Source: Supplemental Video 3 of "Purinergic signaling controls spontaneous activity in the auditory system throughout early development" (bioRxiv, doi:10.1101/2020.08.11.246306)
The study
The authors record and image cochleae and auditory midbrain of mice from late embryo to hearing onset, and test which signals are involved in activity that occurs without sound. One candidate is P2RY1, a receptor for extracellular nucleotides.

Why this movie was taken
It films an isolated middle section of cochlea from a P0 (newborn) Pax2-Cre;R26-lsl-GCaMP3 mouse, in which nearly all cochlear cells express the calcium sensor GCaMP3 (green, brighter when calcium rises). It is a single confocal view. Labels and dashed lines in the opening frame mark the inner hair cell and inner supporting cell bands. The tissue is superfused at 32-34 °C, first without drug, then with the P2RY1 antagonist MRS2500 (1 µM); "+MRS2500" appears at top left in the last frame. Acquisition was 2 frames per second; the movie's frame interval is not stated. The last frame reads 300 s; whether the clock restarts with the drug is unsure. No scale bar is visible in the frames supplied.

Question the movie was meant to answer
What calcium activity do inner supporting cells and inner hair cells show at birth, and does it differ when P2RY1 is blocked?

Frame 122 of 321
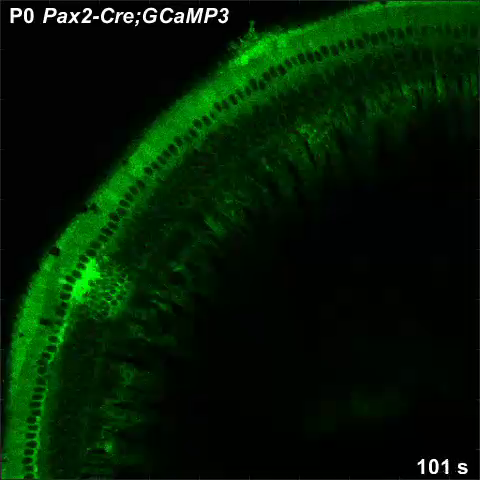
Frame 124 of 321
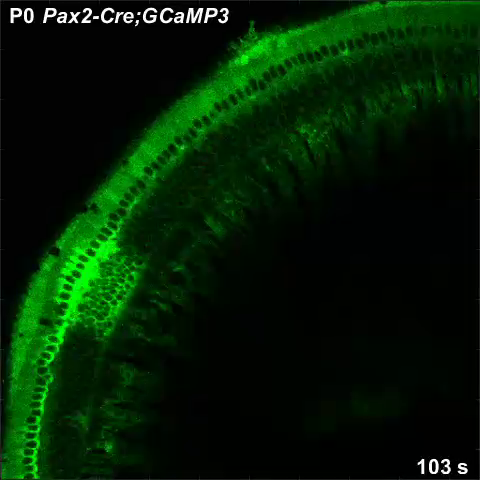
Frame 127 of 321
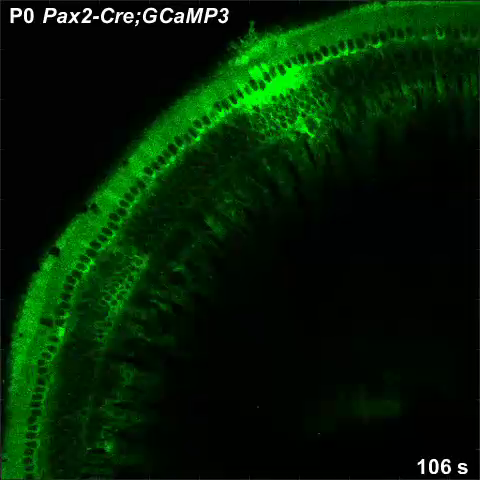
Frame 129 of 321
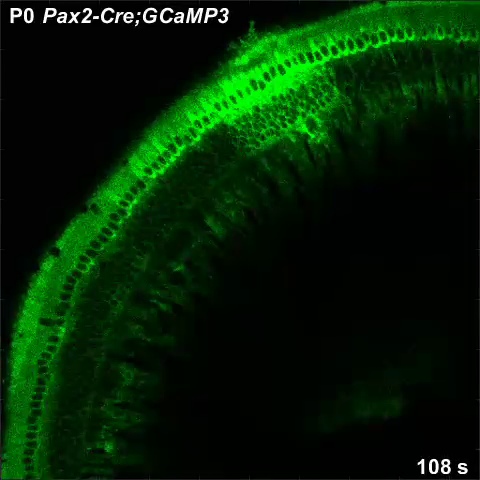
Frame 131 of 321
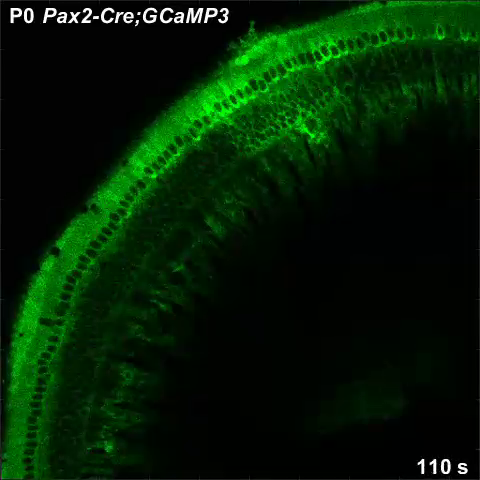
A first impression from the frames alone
A large supporting cell burst drives hair cells far along one side only. Seen: from 101 to 103 s hair cell rims light for about fifteen cells beyond the patch on one side, almost to the row's end, but for only several on the other. From 105 s some of the cells that stayed dim brighten beside the next burst, so they were able to respond. The 88 s burst recruited both sides by 91 s. Established: potassium released by supporting cells depolarizes prehearing hair cells, and in live mice activity can run along the row faster than the supporting cell wave [PMC11695946]. Inference: the signal to hair cells may travel through a directionally uneven path, such as unequal extracellular space, unequal phalangeal coupling or a source below the focal plane, so the visible calcium patch would not predict which hair cells are recruited.

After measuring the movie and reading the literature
One-sided hair cell activation around one burst
In one newborn mouse cochlea, one large supporting-cell burst was accompanied by calcium rises in hair cells far along one side but only a few cells along the other; this is real in the movie, but its cause is untested, and a second burst outside the picture is a simpler guess than a one-way signalling path.

Before hearing begins, supporting cells in the cochlea fire bursts that excite nearby hair cells, by releasing potassium. The first reader noticed that one large burst, at 101 s, was accompanied by hair cell activity far along one side and hardly along the other, and proposed a directionally uneven path.

First, what is missing: no test available here shows the cause. The lower side runs off the picture, frames are 1 s apart, there is one focal plane, and this is one cochlea.

What is seen: 16 of 16 detected hair cells between the burst and the lower frame edge respond, against 5 of 24 on the upper side, four of them next to the patch. The quiet cells could respond; all 24 do so during the 105 s burst. The 88 s burst spreads both ways.

The interpretation is not supported as stated. A fixed uneven path should bias spread the same way, but the 105 s burst is about equally lopsided in the opposite direction (asymmetry +0.61, then -0.51). None of the two interior large events in Video 2 is strongly lopsided. In Video 4's basal panel most single patches are roughly balanced, one small one is not (39/11 px), and the most unequal reach coincides with a second visible patch.

My best guess, about 40%, is a second burst beyond the lower edge. Compared cell by cell with the 88 s event, the extra response is larger at the edge (median 2.13-fold) than near the patch (1.29-fold). A small supporting cell flicker appears on that side, and the authors infer an out-of-frame source for another edge event (Fig 5E legend). Against it: I first took the early brightening of edge cells as a signature of a second source, but the 88 s event shows it too, so it proves nothing.

The weak upper side lies where supporting cells had fired 13 s before. A short after-effect was therefore tempting, and faster potassium clearance after P2RY1 activation is known in older tissue. Across 18 flanks the response was not significantly lower after recent activity (medians 0.34 and 0.53, p=0.32). Ordinary variation between bursts remains possible; Fig 6B shows wide scatter. Fast lateral conduction in supporting cells is known but the lit structures here look like individual hair cell rims.

The paper apparently plots these events (Fig 5E; my matching), states that activation extends beyond the patch, and averages around burst centres (Fig 6C), without directional analysis in what I read. The nearest paper I opened, PMC11695946, already shows recruitment beyond the supporting cell wave. What is left is one lopsided burst followed by one lopsided the other way: real, probably ordinary.

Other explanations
(a) Recent history, about 20%: the weak upper side is where supporting cells fired 13 s earlier, and the 105 s burst is weaker on the side facing that zone. Mechanism untested: hair cell refractoriness, or faster K+ removal (PMC7015667). Test run on all 18 usable flanks without a concurrent patch in Videos 2 and 3: recent (20 s or less) n=7, 0.29-0.62, median 0.34; older n=11, 0.07-1.62, median 0.53; Mann-Whitney p=0.32, so not supported. Also against: crenation is reported only after the first postnatal week.
(b) Ordinary event-to-event variation in reach and cell responsiveness, about 20%: Fig 6B shows wide scatter in hair cells per event; Video 4 has one 39/11 patch.
(c) Fast lateral conduction in supporting cells ('calcium lightning'), about 10%. For: narrow, over 100 µm. Against: individual cells rimmed; described at P4-7.
(d) Fixed directional path, about 5%: bias flips within 4 s, 88 s spreads both ways, and the 105 s burst enters the supposedly blocked stretch.
(e) Source below the focal plane inside the frame, about 3%: untestable in one plane.
(f) Compression, saturation or drift, about 2%.

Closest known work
Nearest: PMC11695946 (opened, passages): in live mice activity spreads along hair cells about 3x faster than the supporting cell wave (61 vs 22 µm/s) and beyond its area. Same: recruitment outruns the patch. New here: only that one burst (1 cochlea) was strongly one-sided and the next was one-sided the other way.
PMC13402436 (opened): 'calcium lightning', stripes averaging 175 x 25 µm at about 71 µm/s beside hair cells after a hotspot wave, mainly rat P4-7. Same: long, narrow, fast. Differs: supporting cell stripe; one-sidedness not reported in the passages read.
PMC7015667 (opened): P2RY1 both releases K+ and speeds its removal; possible mechanism for the history rival; older tissue (P5+1DIV).
PMC6262317 (opened): long-range hair cell synchrony at P1-3, shrinking by P6-7; no directional analysis in the passages read.
Search hits not opened: PMC9929643, PMC5242392, PMC8871368, PMC13237392. One search for asymmetric spread gave no direct match.

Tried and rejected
Fixed direction: rejected (AI +0.61 then -0.51). Codec and saturation: rejected. History effect across flanks: p=0.32, not supported. Early-edge timing as a signature of a hidden source: not specific, the 88 s event shows it too. Frame 68 event (AI -0.38) overlaps other patches and was not counted. Events at row ends were not scored for AI. Spread speed cannot be resolved at 1 s per displayed frame.

